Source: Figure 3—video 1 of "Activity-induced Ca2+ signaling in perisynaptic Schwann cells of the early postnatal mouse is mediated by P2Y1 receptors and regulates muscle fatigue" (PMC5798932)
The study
The authors image diaphragm muscle with its phrenic nerve, dissected from young mice, to ask which receptors underlie calcium signals in terminal/perisynaptic Schwann cells (TPSCs), the glia at the neuromuscular junction, and what these signals do for muscle function.

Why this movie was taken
It compares wild-type mice with P2ry1 mutants, which lack the purinergic receptor P2Y1. Wnt1-Cre drives the calcium sensor GCaMP3 (green, brighter when calcium rises) in Schwann cells, including TPSCs. Nine fluorescence panels, postnatal day 7. Left column: three wild-type diaphragms, phrenic nerve stimulated at 40 Hz for 45 s. Middle column: three mutant diaphragms, high-frequency nerve stimulation. Right column: mutant diaphragms given muscarine in the bath (an agonist of muscarinic acetylcholine receptors); the caption implies these are the same three muscles. The printed label reads 20X; the printed clock runs from 0.05 to 58.85, presumably seconds. Stimulus or drug onset is not marked; no scale bar is given.

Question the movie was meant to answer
Does calcium change in TPSCs during each treatment, when and where, and does this differ between genotypes or treatments?

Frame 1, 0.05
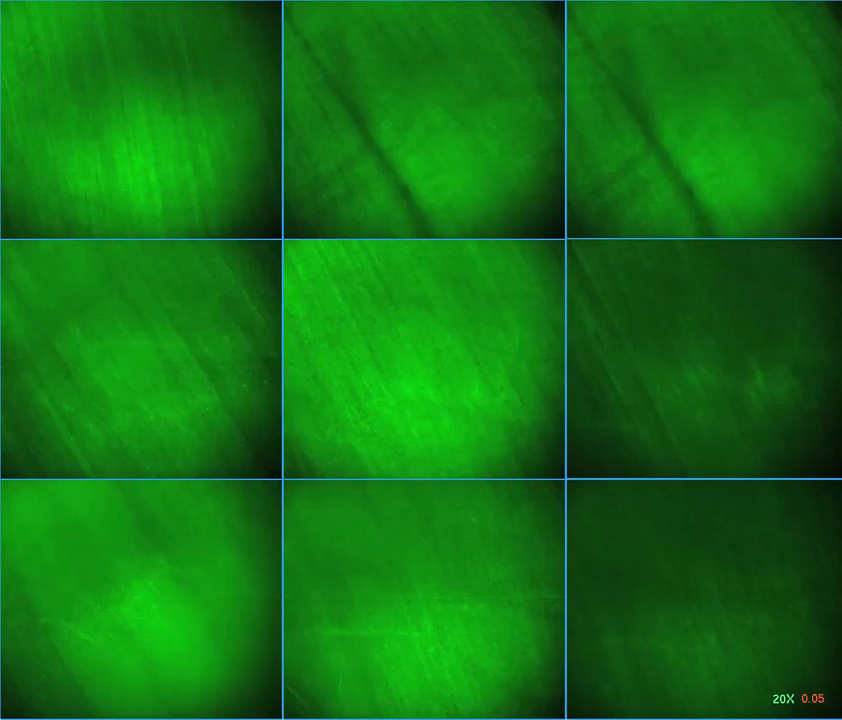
The diaphragm's neuromuscular junctions each join a phrenic motor terminal, a muscle fibre and the terminal Schwann cells (TPSCs) capping the terminal. Firing terminals release acetylcholine and ATP. From other work, ATP is broken down to ADP, which activates P2Y1; this Gq-coupled receptor drives IP3 production and calcium release from the endoplasmic reticulum, letting the glia sense transmission. The experiment asks whether nerve-evoked calcium signals need P2Y1. Muscarine is the control in mutants: Gq-coupled muscarinic receptors can reach the same stores without P2Y1, so a response would show that sensor and stores still work.

The TPSCs now appear to be at rest in all nine panels, with no cluster of sharply bright cell bodies crossing the fibres as an active endplate band would. Parallel muscle fibres show through a diffuse haze, probably tissue autofluorescence plus out-of-focus GCaMP3. Faint threads in the lower wild-type and lower stimulated mutant muscles, and a weak patch in the middle muscarine panel, are probably nerve branches or Schwann cells with resting sensor signal. The same dark cleft crosses both upper mutant panels, supporting reuse of that muscle. Uneven illumination means brightness between panels cannot rank resting calcium; only change within each muscle can.

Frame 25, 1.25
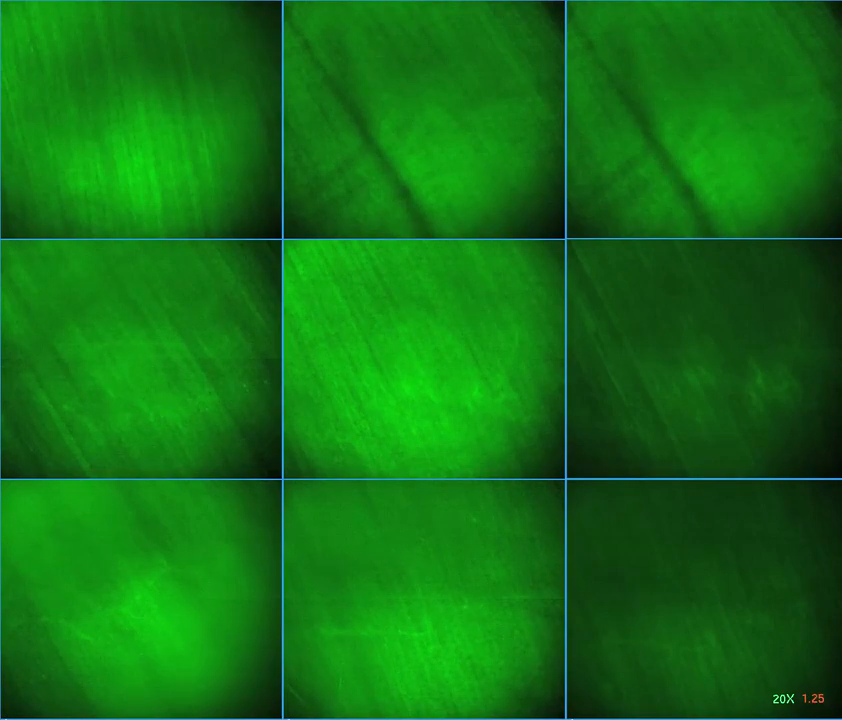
The TPSCs stay at rest over these 1.2 seconds. In no muscle, wild-type or mutant, does a cell body or endplate band brighten beyond the small flicker between neighbouring frames, so there is no sign yet of calcium release in the glia.

This silence cannot yet be read as a genotype difference, because the wild-type TPSCs are as quiet as the mutant ones. Either stimulation and muscarine have not begun, or their effects have not reached the sensor: ATP breakdown, IP3 production and store release take time, and bath muscarine must also diffuse into the tissue. The muscle fibres hold their positions too, which fits an unstimulated nerve but would also fit contraction being blocked pharmacologically.

The weak patch in the middle muscarine muscle neither grows nor spreads, which favours resting sensor signal or tissue fluorescence, though Schwann-cell calcium signals can last seconds, so this interval is too short to settle it.

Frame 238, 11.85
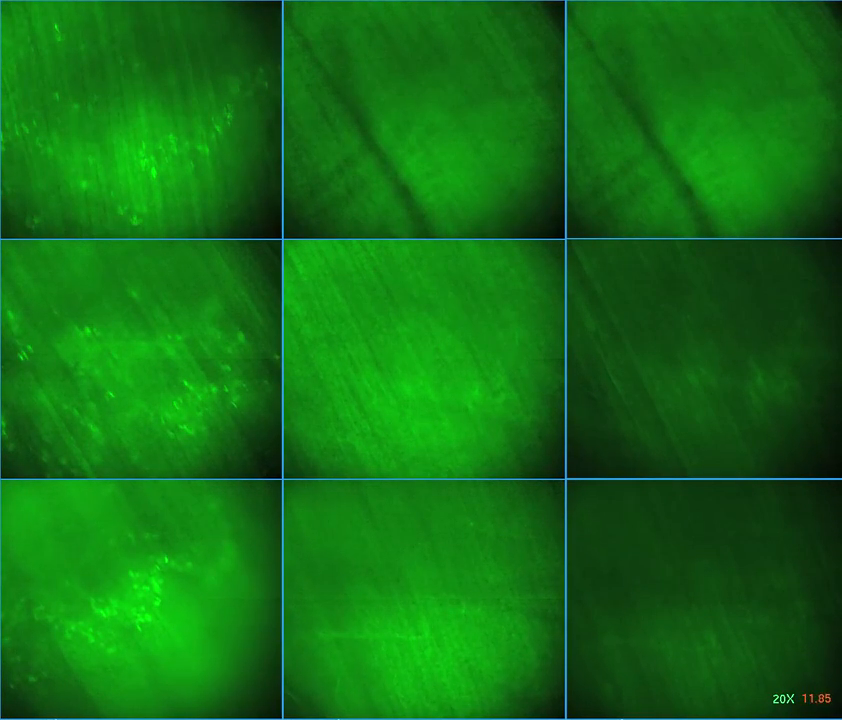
The TPSCs in all three wild-type muscles raise their calcium soon after the nerve starts to fire. At about 7.5 the lower wild-type muscle and the lower stimulated mutant jerk along with a faint twitch in the middle mutant, which is residual contraction and so probably marks the start of the 40 Hz train. GCaMP3-bright cells then appear one by one from about 8.2 in the upper wild-type muscle, 8.7 in the middle and mostly 9.4-10.2 in the lower, forming an irregular band across the fibres and nearing their peak by 11-12. A lag of roughly 0.6 to 2.7 seconds fits ATP release, breakdown to ADP and P2Y1-driven store release better than direct electrical excitation of the glia.

No comparable band lights up in the stimulated mutants. At least the lower mutant's nerve must have driven its muscle, so failed stimulation does not explain its silence. In all three mutants the diffuse glow of the fibres also begins to dim several times faster just after the jerk, probably a metabolic change in working muscle. The acetylcholine released is therefore not enough to evoke a visible response without P2Y1, unless the sensor is poor there. The muscarine panels cannot exclude that yet, since they remain at baseline.

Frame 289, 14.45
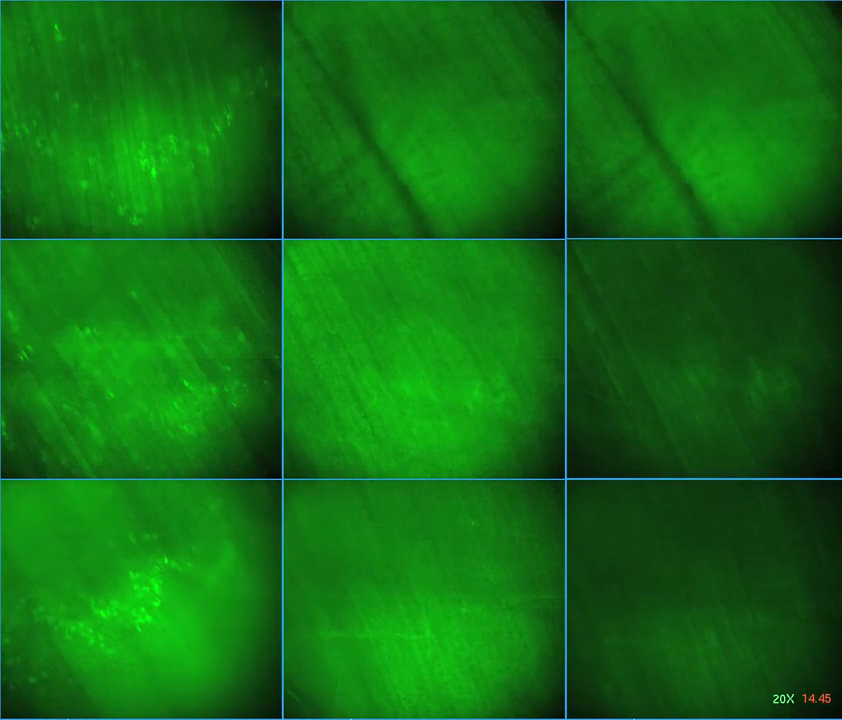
The wild-type TPSCs are starting to bring their calcium down, at different rates in different muscles. In the middle muscle the cells fade together in place, losing about a quarter of their peak contrast, but still stand out clearly. The upper muscle's cells and the lower muscle's dense cluster dim by less than a tenth and stay bright. No new group of cells lights up, so recruitment is probably over.

The train began only about seven seconds ago and should run for 45, so the decline starts while the nerve is still firing and the signal is limiting itself. P2Y1 desensitization, partly emptied stores or less ATP release could reduce calcium release, letting pumps return calcium to the endoplasmic reticulum or export it. These frames cannot separate those causes. Bleaching fits poorly, because the middle muscle's cells lose contrast while the tissue around them hardly dims.

The stimulated mutants still show no active band, so a response merely delayed by a few seconds becomes less likely. The muscarine panels also remain at baseline, leaving sensor and store function in the mutants untested.

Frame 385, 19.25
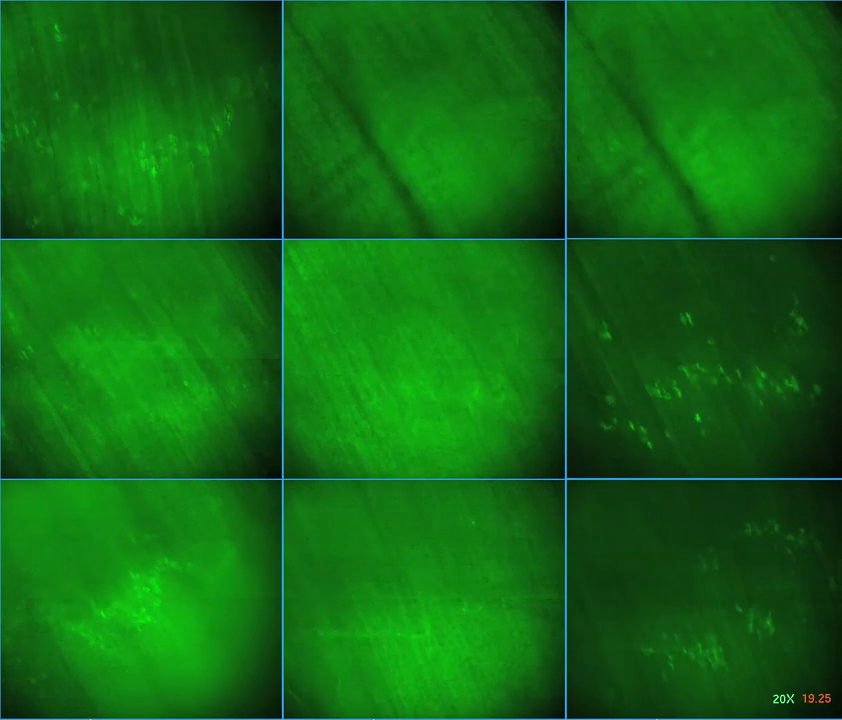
The mutant TPSCs now raise their calcium in muscarine, showing that they can generate a signal without P2Y1. The middle and lower muscles jolt at about 15.4-17, and the lower one briefly loses focus, so the drug was probably added then; their first cells light up within about a second of the tissue settling. In both, a few GCaMP3-bright cells at 17.7-18 are joined by many neighbours over the next second or so, forming a broken band. This staggering probably reflects uneven drug arrival or sensitivity rather than a wave passed between cells. The upper muscle shows only faint spots beside the cleft, an early response. The middle muscle's weak patch lies where cells now light up, so it was probably resting sensor signal in TPSCs.

Muscarinic receptors are probably driving IP3-mediated store release, though an indirect effect through other cells is possible. The resting patterns of the stimulated and muscarine panels match, so these are the same fields. A poor sensor or empty stores therefore no longer explains the silence of the middle and lower mutants during stimulation.

Wild-type calcium keeps falling: the middle muscle's signal is down to about a quarter of its peak and the lower to about half, while the upper cells remain clearly active. The upper muscle's diffuse fibre glow dims as well.

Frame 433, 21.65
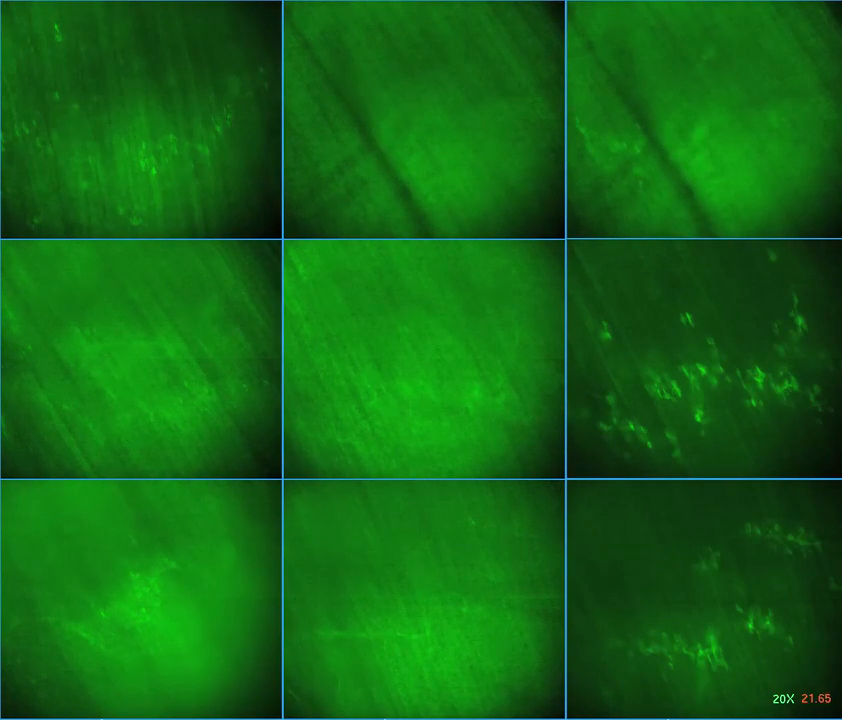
The mutant TPSCs are still building their muscarine response, and the third muscle has now joined: in the upper one, the faint spots beside the cleft have become a recognisable cluster of GCaMP3-bright cells. In all three muscles the signal of the active cells roughly doubles, and the climb slows only a little within the interval. Cells already active show more of their branched outline and dim neighbours along the band appear. Calcium has probably spread through more of each cell as bath muscarine keeps occupying its receptors, although out-of-focus glow may make the cells look fuller.

With all three mutants responding in the fields that stayed silent during stimulation, a poor sensor or empty stores is now an unlikely reason for that silence. Stimulated mutants still form no active band.

Wild-type calcium continues to fall: the lower cluster is down to about a third of its peak, the middle muscle is near baseline, and the upper cells dim slightly but remain active.

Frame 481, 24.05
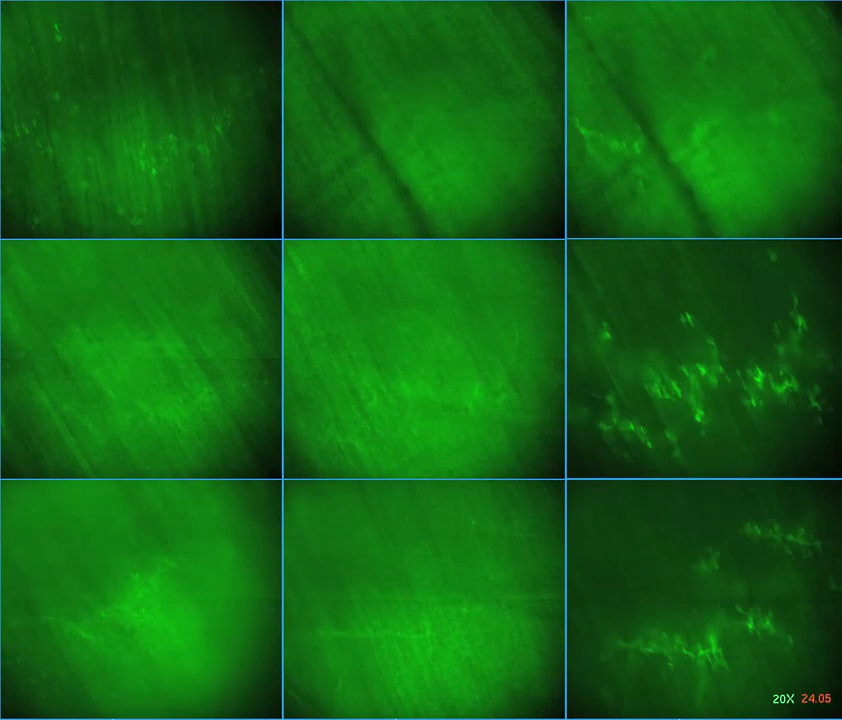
The mutant TPSCs are still building their muscarine response. Cells already bright gain about a fifth more signal in the middle and lower muscles and nearly a third in the upper one, where the cluster beside the cleft now shows a clear branched outline. Fainter structures also join in all three: processes and diffuse patches around the middle and lower bands, and a few weak cells across the cleft in the upper muscle. Muscarine resists acetylcholinesterase, so continued receptor occupancy probably keeps IP3 production going while the drug reaches deeper cells. Some newly lit strands are probably Schwann cells along nerve branches rather than TPSCs.

Wild-type calcium keeps falling. The upper muscle's cells dim to roughly two-thirds of their peak but remain distinct, the lower cluster fades further into the surrounding haze, and the middle muscle is almost at baseline. The wild-type middle muscle was already fading within a few seconds of its first visible response, while muscarine signals of similar age still rise. This fits faster shutdown of the purinergic signal, but genotype and stimulus both differ.

The stimulated mutants still form no active band.

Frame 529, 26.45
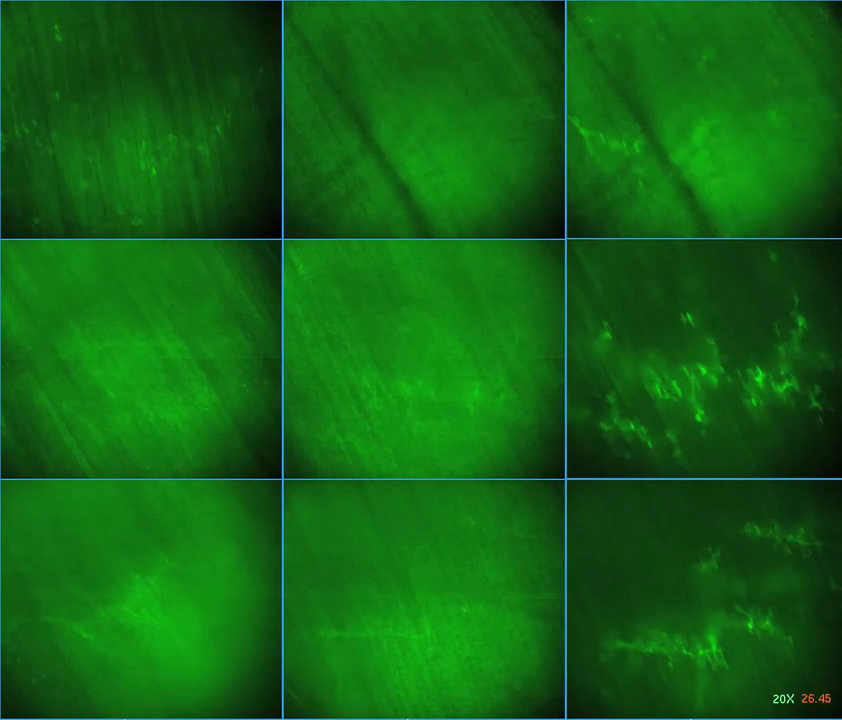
The mutant TPSCs near a plateau in muscarine while structures around them are still being recruited, about eight seconds after the middle and lower muscles first responded. Cells already bright gain only about a tenth, but processes and diffuse patches beside the middle and lower bands, and weak cells across the cleft in the upper muscle, brighten by more than half. No cells switch on and off together. In the bright cells ongoing receptor drive therefore probably roughly balances calcium removal, while deeper TPSCs or Schwann cells along nerve branches are still responding, probably because the drug reaches them later. Sensor saturation could hide further rise in the brightest cells.

The stimulated mutants still show no active band. Faint mottling in the middle muscle and the thread in the lower one lie at the positions of the bands that muscarine lights up. These are probably resting TPSCs and nerve-branch Schwann cells that are in view but not responding, so a missed endplate zone does not explain the silence.

In wild-type muscle the upper cells fall to about half of their peak but remain distinct, the lower cluster weakens further, and the middle muscle is near baseline.

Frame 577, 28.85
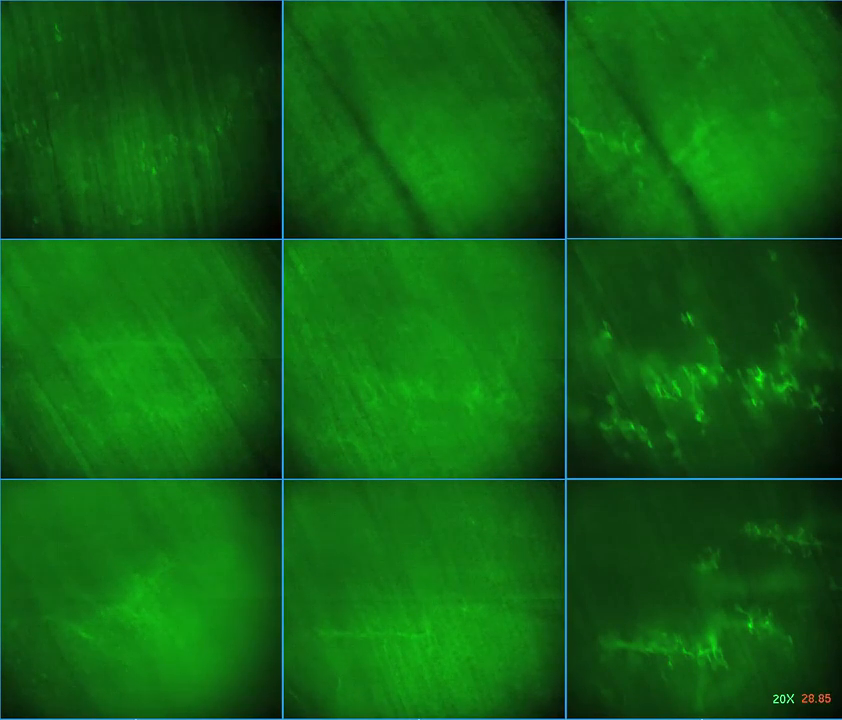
The mutant TPSCs hold calcium high in muscarine, more than ten seconds after the middle and lower muscles responded, and the glial network around them is still filling in. The bright cells gain only a few percent with their branched outlines intact. Outside them, a thin extension and diffuse bands in the lower muscle, processes in the middle one and weak cells across the cleft in the upper one brighten by roughly a quarter to a third. Such linked, strand-like structures are probably Schwann cells along nerve branches or deeper TPSCs. No cell-by-cell oscillation is visible.

The wild-type upper muscle's cells lose a little more contrast but remain distinct, while the lower cluster stays weak and the middle muscle near baseline. The train began at about 7.5, so 45 s of stimulation should still be running if the clock is in seconds. The decline is then adaptation under continued firing rather than recovery after the stimulus, though whether it lies in ATP release, P2Y1 or the stores remains open.

The stimulated mutants still show no active band, so no strong cumulative response to the train has appeared without P2Y1.

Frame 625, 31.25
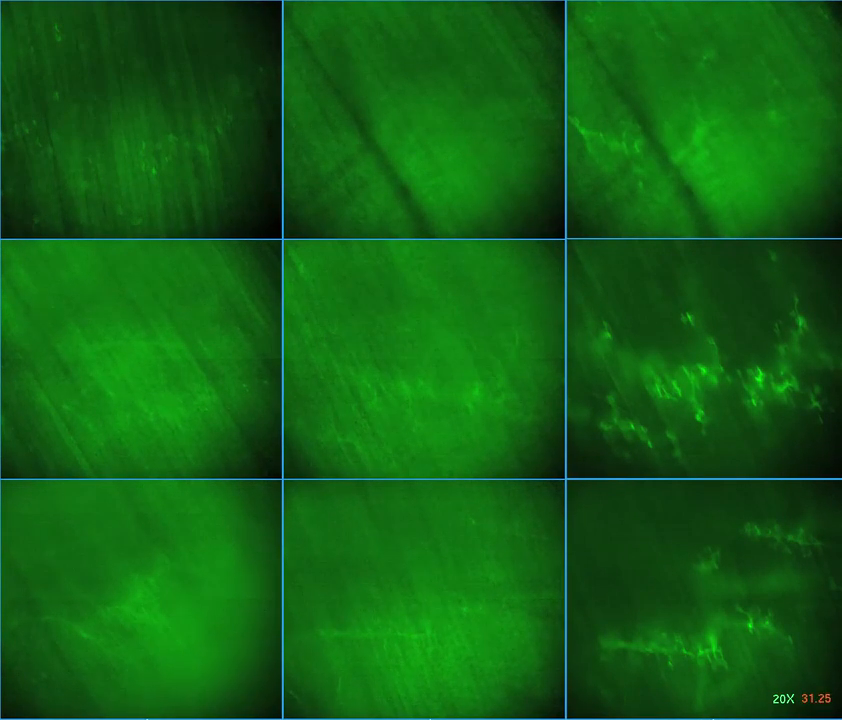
The mutant TPSCs hold calcium high in muscarine, now about thirteen seconds after the middle and lower muscles first responded. The bright cells are steady in all three muscles, and the surrounding processes and diffuse patches gain only a little more, so recruitment is slowing. Release and entry therefore probably balance removal in most cells.

This persistence also bears on the wild-type fade. The muscarine cells show no fading and their surroundings hardly dim, so bleaching is unlikely to cause the wild-type decline, provided illumination is similar. The stimulated muscles' diffuse fibre glow does dim, most strongly in the upper wild-type muscle, and it did so mainly after the train began. It more probably reflects a change in working muscle, such as altered metabolic autofluorescence, than bleaching. Wild-type calcium continues to fall slowly in the upper muscle, whose cells are distinct but weaker. The lower cluster is now faint, and the middle muscle stays near baseline. The differing decay times suggest that ATP release or P2Y1 desensitization varies between muscles, though this cannot be tested here.

The stimulated mutants still show no active band.

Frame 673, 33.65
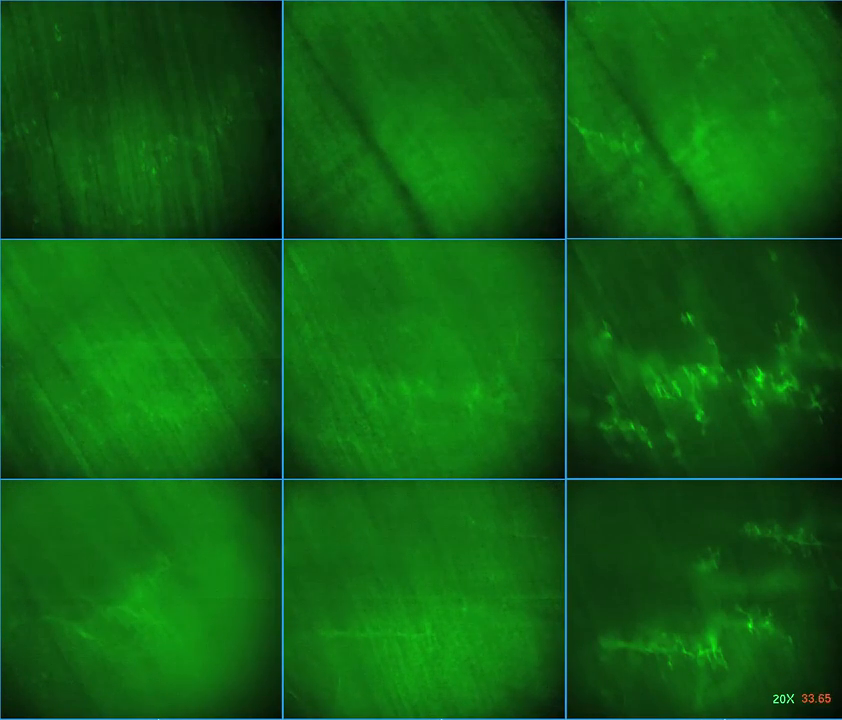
The TPSCs barely change over these 2.4 seconds. In all three mutant muscles the same cells hold calcium high in muscarine, now for about fifteen seconds in the middle and lower muscles, with their bright branched outlines intact and no cells dropping out; only the fainter structures around them still gain slightly. Mutant glia can therefore sustain a calcium signal as well as start one, probably through lasting receptor occupancy, so loss of P2Y1 has not broadly disabled their calcium handling.

The wild-type response has ended in the middle muscle and almost ended in the lower one, but in the upper muscle the cells keep a little over a third of their peak contrast and are still fading slowly. The last note put the differing decay times down to ATP release or P2Y1 desensitization, but store content, calcium removal and focal depth could also differ between muscles.

The stimulated mutants still show no active band; the lower thread varies no more than the flicker between neighbouring frames.

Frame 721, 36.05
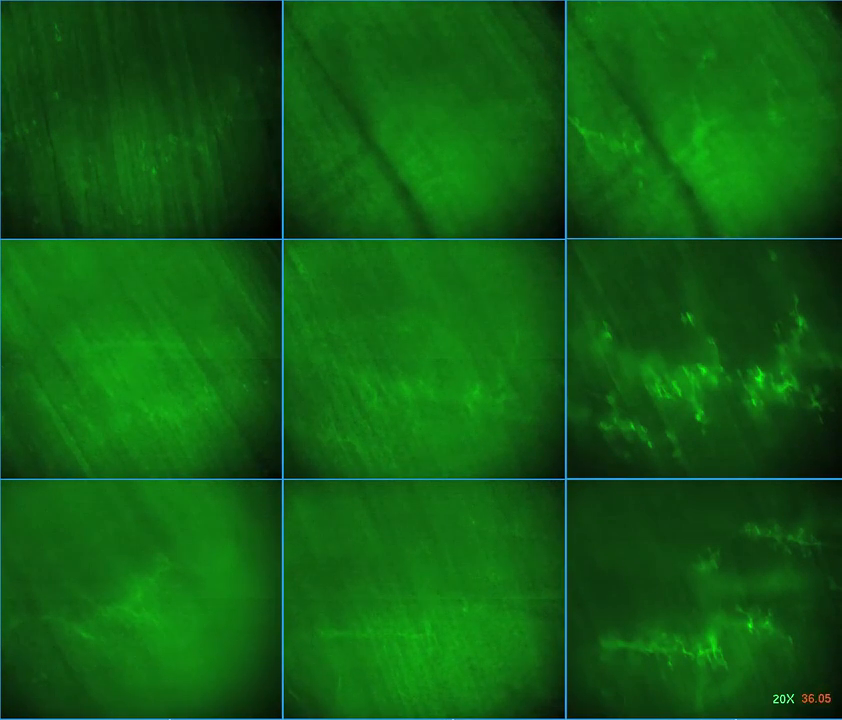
The TPSCs again change very little. In muscarine, the mutant cells keep calcium high in the same bright clusters, now for roughly seventeen seconds in the middle and lower muscles, with no recruitment, clear recovery or oscillation. Continued receptor drive probably still balances calcium removal.

In wild-type muscle, only the upper panel's cells may still be declining: those toward one edge of the band lose a little contrast, while a few near its centre remain distinct. The lower muscle's faint cluster is steady, and thread-like structures were already visible there at rest, so what remains may be mostly resting GCaMP3 signal rather than continuing release. The middle muscle stays near baseline. If the 45-s train is still running, continued firing is not re-evoking the signal, as expected if P2Y1 signalling has adapted, although falling ATP release would look the same.

The stimulated mutants still show no rise.

